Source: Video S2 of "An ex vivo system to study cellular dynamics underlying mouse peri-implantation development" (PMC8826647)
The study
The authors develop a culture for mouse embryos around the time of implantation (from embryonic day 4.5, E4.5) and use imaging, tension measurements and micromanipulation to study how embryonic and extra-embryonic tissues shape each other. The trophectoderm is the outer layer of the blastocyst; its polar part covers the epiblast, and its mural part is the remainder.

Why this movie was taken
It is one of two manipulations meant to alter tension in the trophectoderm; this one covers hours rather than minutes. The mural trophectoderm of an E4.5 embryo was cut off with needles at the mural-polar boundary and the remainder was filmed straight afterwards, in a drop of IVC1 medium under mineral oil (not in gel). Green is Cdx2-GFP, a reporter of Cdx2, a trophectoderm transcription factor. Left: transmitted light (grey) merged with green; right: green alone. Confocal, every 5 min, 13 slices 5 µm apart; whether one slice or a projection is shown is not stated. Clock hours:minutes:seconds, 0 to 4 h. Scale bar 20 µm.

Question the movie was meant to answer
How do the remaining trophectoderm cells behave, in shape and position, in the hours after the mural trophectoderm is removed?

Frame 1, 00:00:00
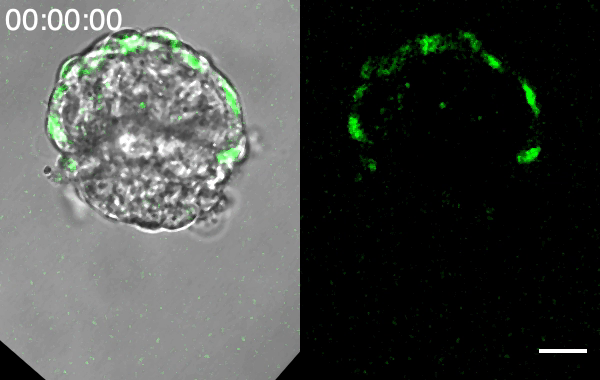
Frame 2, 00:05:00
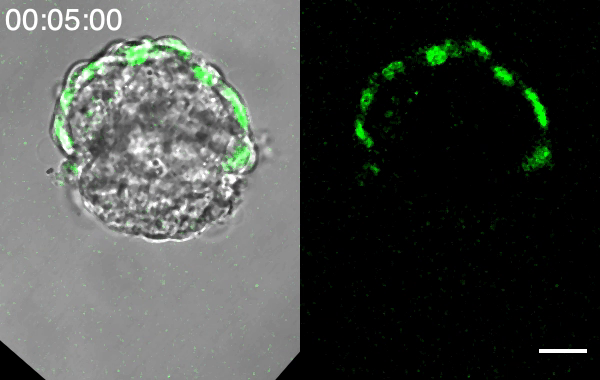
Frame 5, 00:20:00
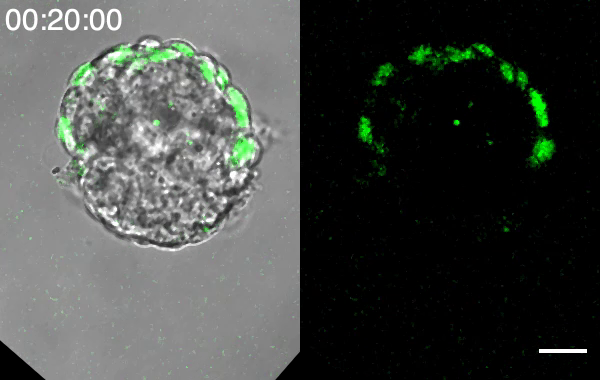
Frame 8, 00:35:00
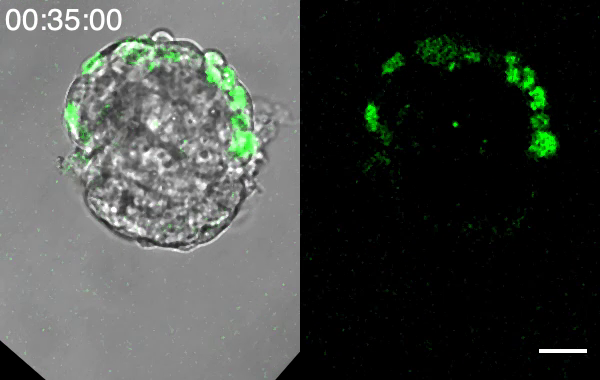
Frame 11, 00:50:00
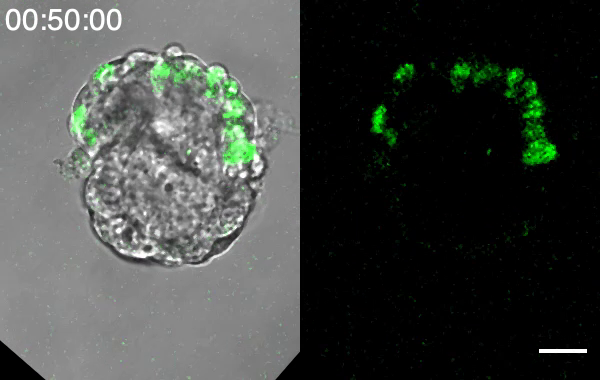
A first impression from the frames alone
The explant body slides about 40 µm along its own axis while the debris at the cut rim stays nearly still. Seen, rough readings from the contact sheets: between 00:00 and about 02:00 the crown and bulge tip both move roughly 40-45 µm in the direction of the bulge. The debris on both flanks stays within a few micrometres of its place in the field, and the edge-cell margin moves only about 8 µm. The notes describe margins receding from the tip. In field coordinates, the core and crown move past an almost fixed rim. Inference: the cut rim or its debris may be anchored to the dish, and a contracting rim may squeeze the body out, like a cap slipping off a ball. Rivals are rolling, stage drift, or debris lying loose on the dish. In-plane rotation would move one flank up and the other down, which is not seen.

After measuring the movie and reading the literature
Trophectoderm cap shortens as embryo core moves past
In one implantation-stage mouse embryo whose lower shell was cut off, the remaining outer cap shortened towards its cut edge while the inner tissue moved past that edge, about 25 µm in 35 minutes; this fits the known contraction of the cap, and whether the edge was stuck to the dish could not be tested.

Limits first. This is one embryo in one displayed plane or projection. Contraction as the cause, attachment to the dish, and motion in depth could not be tested.

Cutting away the mural trophectoderm leaves a polar cap with a free edge on a ball of epiblast and primitive endoderm. The first reader noticed that crown and bulge travel through the field while edge debris hardly moves. By frame 26 the tip has moved 46 µm and the crown 35-41 µm, whereas the left debris has gone about 6 µm the other way.

Several measurements go against the finding as written. Only 2 of 4 rim-side landmarks lack net motion with the body; right-hand blebs and the right edge cell move 7-10 µm with the bulge, and the loose right granules wander about 15 µm. It is not one slide: the explant first lengthens with its crown almost still, then crown and tip move together 23 and 25 µm in 35 min (frames 10-17), and interior texture moves most in the lower third. From frame 18 a blurred cap makes crown position depend on the slice.

The relative motion nevertheless survives its main check. With 4 of 4 rim definitions, crown-to-rim distance falls and rim-to-tip distance rises by frame 17, and the cap's arc shortens by 21-34%. Stage drift cannot do this. Estimated volume above the rim halves while that below more than doubles, with a total gain of 12%. Rim width stays at 80-81 µm, which does not support a contracting rim ring. Cap shortening that displaces the core through the open side fits best (about 65%); active contraction is inferred from the paper's other data.

Anchorage stays open (about 25%). The outline's centre moves 36 µm while the left debris stays, which suggests holding at the rim unless drift cancels. But no dish mark was found, and the legend says the trophectoderm did not adhere or spread. Some tilt is likely; rigid rolling as the main cause is unlikely but not excluded.

The one informative second movie, in gel, repeats only in part: proximal tissue sinks about 12 µm between two rim horns, but just one of the two horns stays.

The authors report constriction and invagination and, in Figure S2I, a shape change within 30 min 'due possibly to pTE contraction'. Weberling and Zernicka-Goetz showed contractile polar trophectoderm pushing the epiblast into the cavity. What is left is a modest measured detail. Z-stacks of the authors' four embryos, with beads on the dish, would settle anchorage.

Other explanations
1. Stage drift: cannot explain opposite changes in crown-rim and rim-tip distance. Added drift on top of a real shape change, about 25%: not excluded, as the only background pattern stays fixed to the camera.
2. Rigid rolling or tilt as main cause, about 10-15%. For: debris loses focus and a blurred cap appears from frame 17-18, so some tilt or height change is likely; texture correlation falls to about 0.5 in the middle and lower thirds in frames 13-17, as tissue entering or leaving the plane would give. Against: turning a near-sphere about its flanks does not shift its outline past them; Cdx2 cells stay visible. No 3D test could be run.
3. Loose debris: likely for the right granules; unlikely for the left clump, continuous with the cut margin to frame 17, but attachment is judged by eye only.
4. Growth or rounding after surgery: contributes (volume +29% by frame 26), cannot explain loss above the rim.
5. Endoderm spreading up over the cap: possible later, not separable here.

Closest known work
Nearest: PMC7816124 (passages opened): contractile polar trophectoderm pushes the epiblast into the blastocyst cavity, with a measured 'pushing distance'. Same: cap drives core. Different: intact implanting embryos, no cut edge. LEFT AS NEW: only the course of the core-past-edge motion in one cut embryo.
PMC8826647 (source, opened): same embryo; constriction, invagination and an S2I shape change attributed to contraction; no core-past-rim measurement found.
PMC6686005 (passages opened): folding by apical constriction, blocked by ROCK inhibition, drives growth to the abembryonic pole and endoderm spreading.
PMC10476174 (passages opened): trophoblast adhesion suggested to release tension and help egg cylinder formation; engineered crypt.
PMC10157138 (passages opened): polarity inversion rather than folding; nothing on this motion in the passages read.

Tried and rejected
Registering to a dish mark: background correlation peaks at or near zero shift even when the embryo jitters, so I read it as a pattern of the optics. Automatic debris tracks slipped and were replaced by hand readings. Counting Cdx2 objects as cells failed because objects merge. Purse-string narrowing: not found. Earlier report quoted minimum width below the rim (66 to 76 µm); width at the rim itself is unchanged. Literature searches on microsurgery and on retracting caps gave nothing closer.

